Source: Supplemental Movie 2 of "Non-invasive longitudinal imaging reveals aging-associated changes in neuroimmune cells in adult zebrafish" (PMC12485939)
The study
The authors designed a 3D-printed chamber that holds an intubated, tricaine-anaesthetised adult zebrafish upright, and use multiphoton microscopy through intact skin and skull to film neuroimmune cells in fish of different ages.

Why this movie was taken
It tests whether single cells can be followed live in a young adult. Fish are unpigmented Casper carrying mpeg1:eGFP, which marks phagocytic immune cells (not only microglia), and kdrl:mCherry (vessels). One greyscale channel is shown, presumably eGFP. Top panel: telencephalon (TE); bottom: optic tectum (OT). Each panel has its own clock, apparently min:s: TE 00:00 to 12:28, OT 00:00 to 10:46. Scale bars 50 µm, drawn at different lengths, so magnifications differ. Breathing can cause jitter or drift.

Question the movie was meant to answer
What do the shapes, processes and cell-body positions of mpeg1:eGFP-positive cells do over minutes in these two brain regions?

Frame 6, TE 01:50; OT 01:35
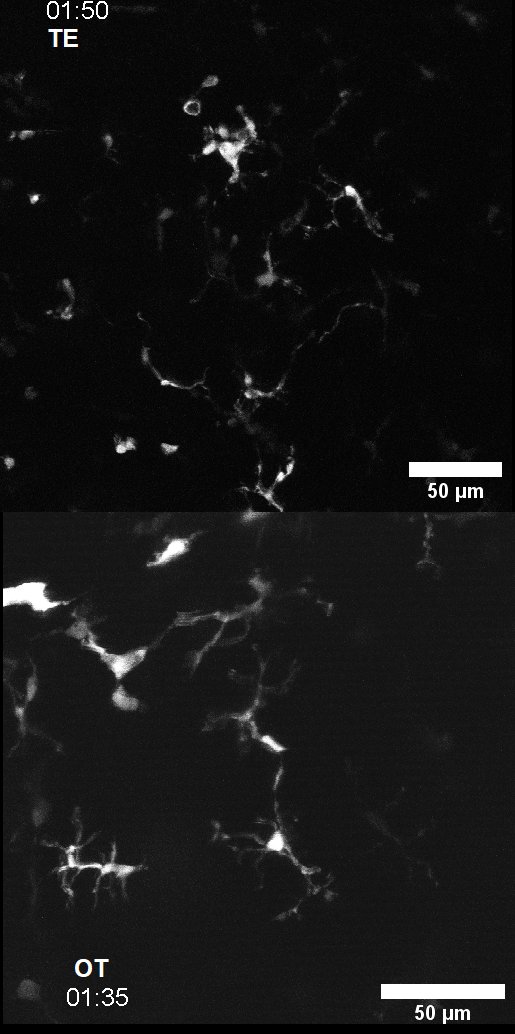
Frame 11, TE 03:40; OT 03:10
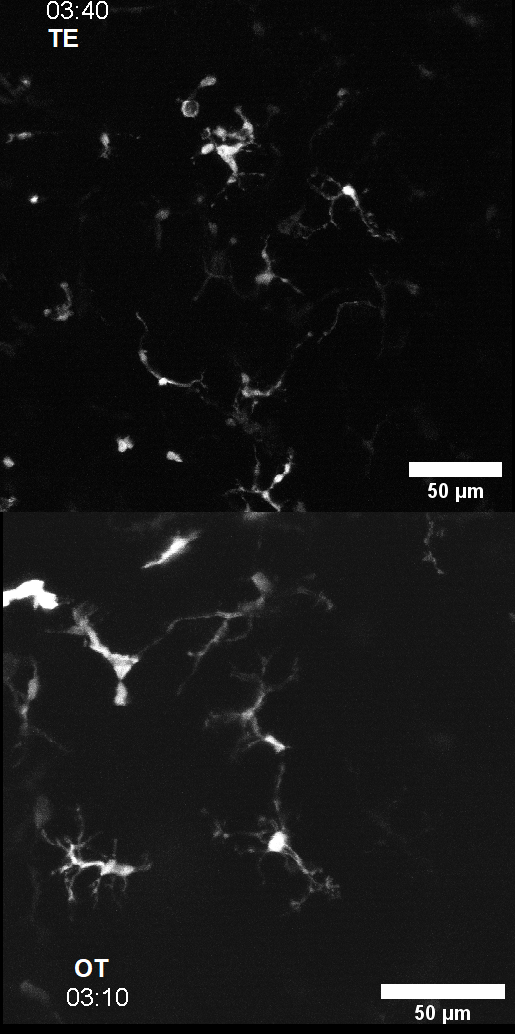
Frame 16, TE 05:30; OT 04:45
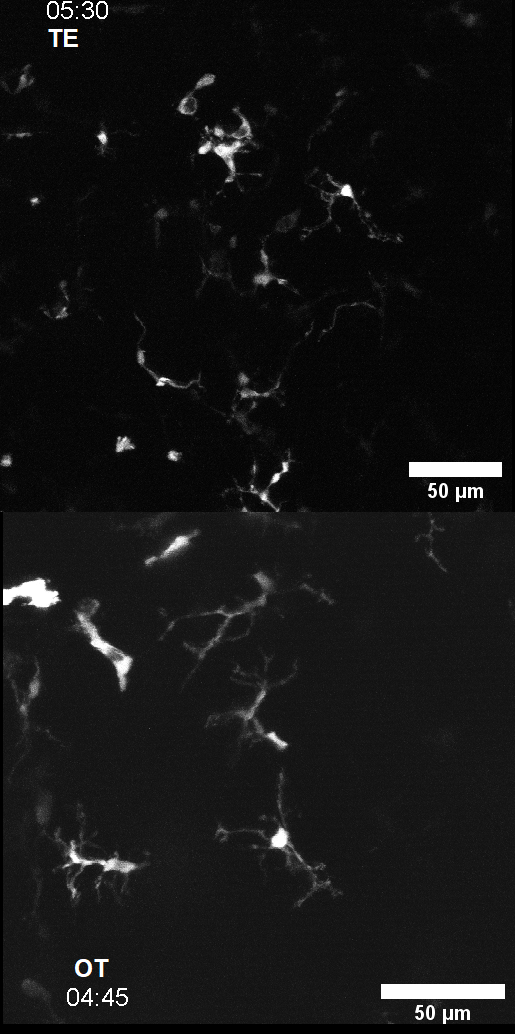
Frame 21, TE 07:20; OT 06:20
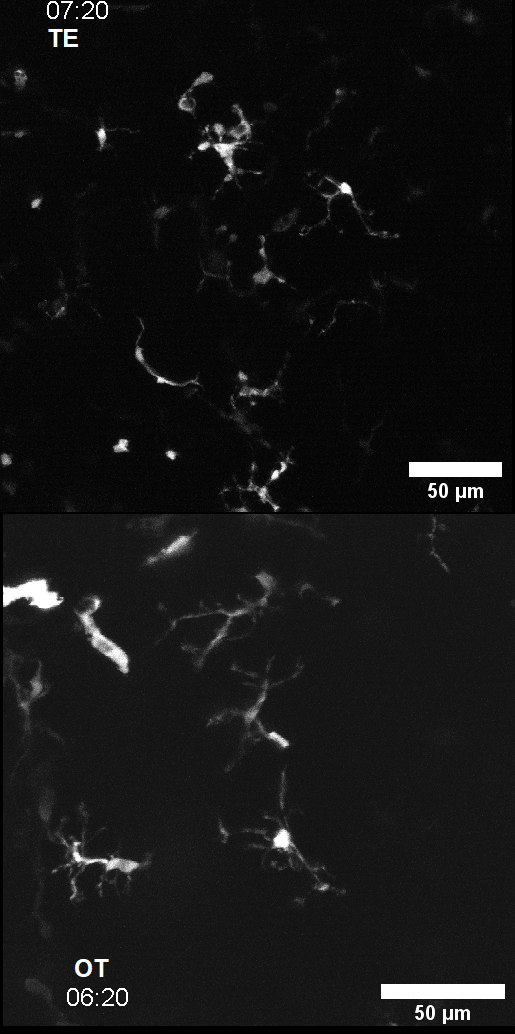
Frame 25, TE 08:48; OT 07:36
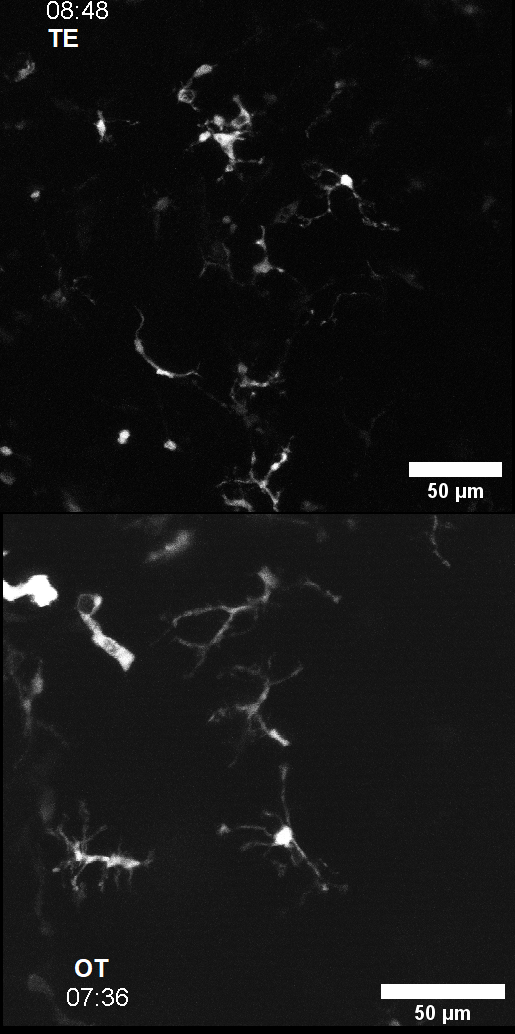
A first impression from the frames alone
A curling sheet becomes a long-lived ring, which is dismantled in place. Seen: a dim sheet curls and refolds (frames 6-11), gathers into a dim-centred swelling (frame 13 on), becomes a nearly closed thin-walled ring (frames 24-28), and disappears by frame 30, leaving a knob on its thicker side. The swelling and ring together last about 5 min, longer than the clear-ring phase alone. The ring never moves toward the soma. Established: lamellae can fold into phagocytic or macropinocytic cups, and cups can abort. Inference: this may be a frustrated or abandoned engulfment by an adult microglia, or a cell end wrapped temporarily around an unlabelled object such as a neuronal soma or vessel.

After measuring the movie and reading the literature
A brain immune cell's abandoned grab
In the midbrain of one living adult zebrafish, the tip of one immune cell formed a ring about 8 micrometres wide around a dim, unlabelled space, kept it for just under two minutes and then lost one side of it, which resembles the aborted phagocytic grabs already filmed in fish larvae and adult mouse tissue, although no target was labelled and depth was not recorded in the movie.

This rests on one event in one cell of one fish. The tests that would settle its meaning, a z-stack and labels for target, vessels and membrane, are not in the movie.

In the optic tectum of a young adult zebrafish, an mpeg1:eGFP cell changes from a three-armed triangle to a rod. The end facing the bright marginal cell first carries a dim, fan-like sheet (frames 1-12). The sheet gathers into a dim rounded swelling (13-21), and from frame 22 a thin left wall and a thick right arm enclose a dim centre.

The ring is real as an image. A ring fit scores 11-20 grey levels in frames 22-28 and 1.0 or less afterwards; random positions reached 9.5. In the whole panel it is the strongest ring in all six frames from 23 to 28. The score is not perfectly specific: it rose to 7.9 in frame 12, and a small gap elsewhere in the same cell scored 26 in frame 5. The ring is 6.5-8 um across, and its centre stays within about 1.4 um after drift correction. It opens at the top left in frame 29, leaves a left stub in frame 30, and by frame 31 only the thick arm remains. The clear ring lasts just under two minutes; swelling plus ring, about five. No ring-sized body was seen travelling to the cell body.

The main worry is depth. Stacks were recorded, much of the field dims, and one cell fades over the very frames in which the wall is lost. Against this, the same cell's stalk and right arm stay bright while the left wall disappears, and the wall was assembled from parts seen earlier. Depth may still contribute, or be the main cause.

The best reading, at about even odds, is an aborted phagocytic cup at a branch tip. That is inference: object, closure, release and cause are untested. A brief embrace of a healthy cell body or vessel would look the same.

The source paper describes only balanced protrusion and retraction; all four figures and Supplement 5 were checked, and none reports this. The behaviour is known. In zebrafish larvae about 40% of microglial cups are aborted, defined as lasting at least 1.5 minutes and then failing or letting go. In adult mouse slices, control cups last 5.6 minutes on average, and one is shown forming and retracting over about 4 minutes. The present event fits those numbers.

What is left as new is the setting: one example in a living adult fish. A faint loop in a neighbouring cell is too weak to count as a repeat.

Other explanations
1. Temporary wrapping of a healthy soma or vessel cross-section, with no attempt to eat it (about 0.2). For: cell-sized, fixed, let go. Against: nothing specific; kdrl:mCherry is not shown, so it cannot be separated from an aborted cup.

2. Depth change: a structure leaving the recorded stack explains the disappearance (about 0.2 as the main cause; likely a contributor). For: several cells dim, one over frames 25-31; a dim disc then a sharp ring is what sectioning a shell would give. Against: the same cell's stalk and right arm stay bright, loss is one-sided rather than a shrinking disc, and the ring is assembled from a sheet and an arm. A left rim lying at another depth is not excluded.

3. Completed uptake with rapid shrinkage or transport (about 0.05). For: a small dark hole in the stalk at about frames 30-33. Against: much smaller, not traced to the ring, and the ring opens first.

4. Empty macropinocytic cup (about 0.05). For: lamellar curling. Against: large, minutes long, fixed centre; not excluded.

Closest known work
Nearest: PMC9674339 (Moller et al., eLife 2022; passages opened). Larval zebrafish microglia with membrane labels: about 10 phagocytic contacts per hour, almost 60% close and about 40% are aborted; about 70% of engulfments are branch-mediated. 'Aborted' = a cup lasting 1.5 min or more that fails to close or is released again; successful ones go to the soma. They state attempts can be read from the microglial membrane label alone. Same: branch-tip cup lost after minutes, no transport. Differs: larva, membrane label, and labelled apoptotic neurons in part of the work; here adult, non-membrane eGFP, no target. It cites Mazaheri 2014 for earlier aborted attempts (not opened).

PMC7250868 (Sci Rep 2020; passages opened). Adult mouse spinal slices, two-photon: 'formation and retraction of a phagocytic cup over approximately 4 minutes'; control microglia make 3.13 cups per 30 min lasting 5.6 +/- 0.7 min. Same: cup forms and retracts in about 5 min. Differs: mouse, ex vivo slice.

PMC4553390 (Morsch 2015; passages opened). Larval zebrafish spinal cord: bulbous phagocytic cups and a phagosome-like structure of about 10 um after neuron ablation. Differs: uptake after injury.

PMC3620049 was queried for cups and gave no match.

Left as new: only the setting, one example in a living adult zebrafish optic tectum imaged through the skull.

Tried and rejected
Noise or chance overlap: unlikely, from the fit null and the whole-panel search, with the limits stated. Lateral drift: does not explain it. Duplicate frames: none. Loss of focus or depth: weakened, not excluded. Small stalk hole at frames 30-33 as a transported vesicle: no continuity seen. S4 as a replicate: inconclusive. TE ring as a positive control: strong early (up to 29.6), but the fit is near zero or negative in frames 27, 29, 33 and 35, partly because tracking slipped by the end, while a small ring is still visible by eye. A low fit score therefore does not prove absence; the disappearance of the OT ring rests on the images as well as the fit.

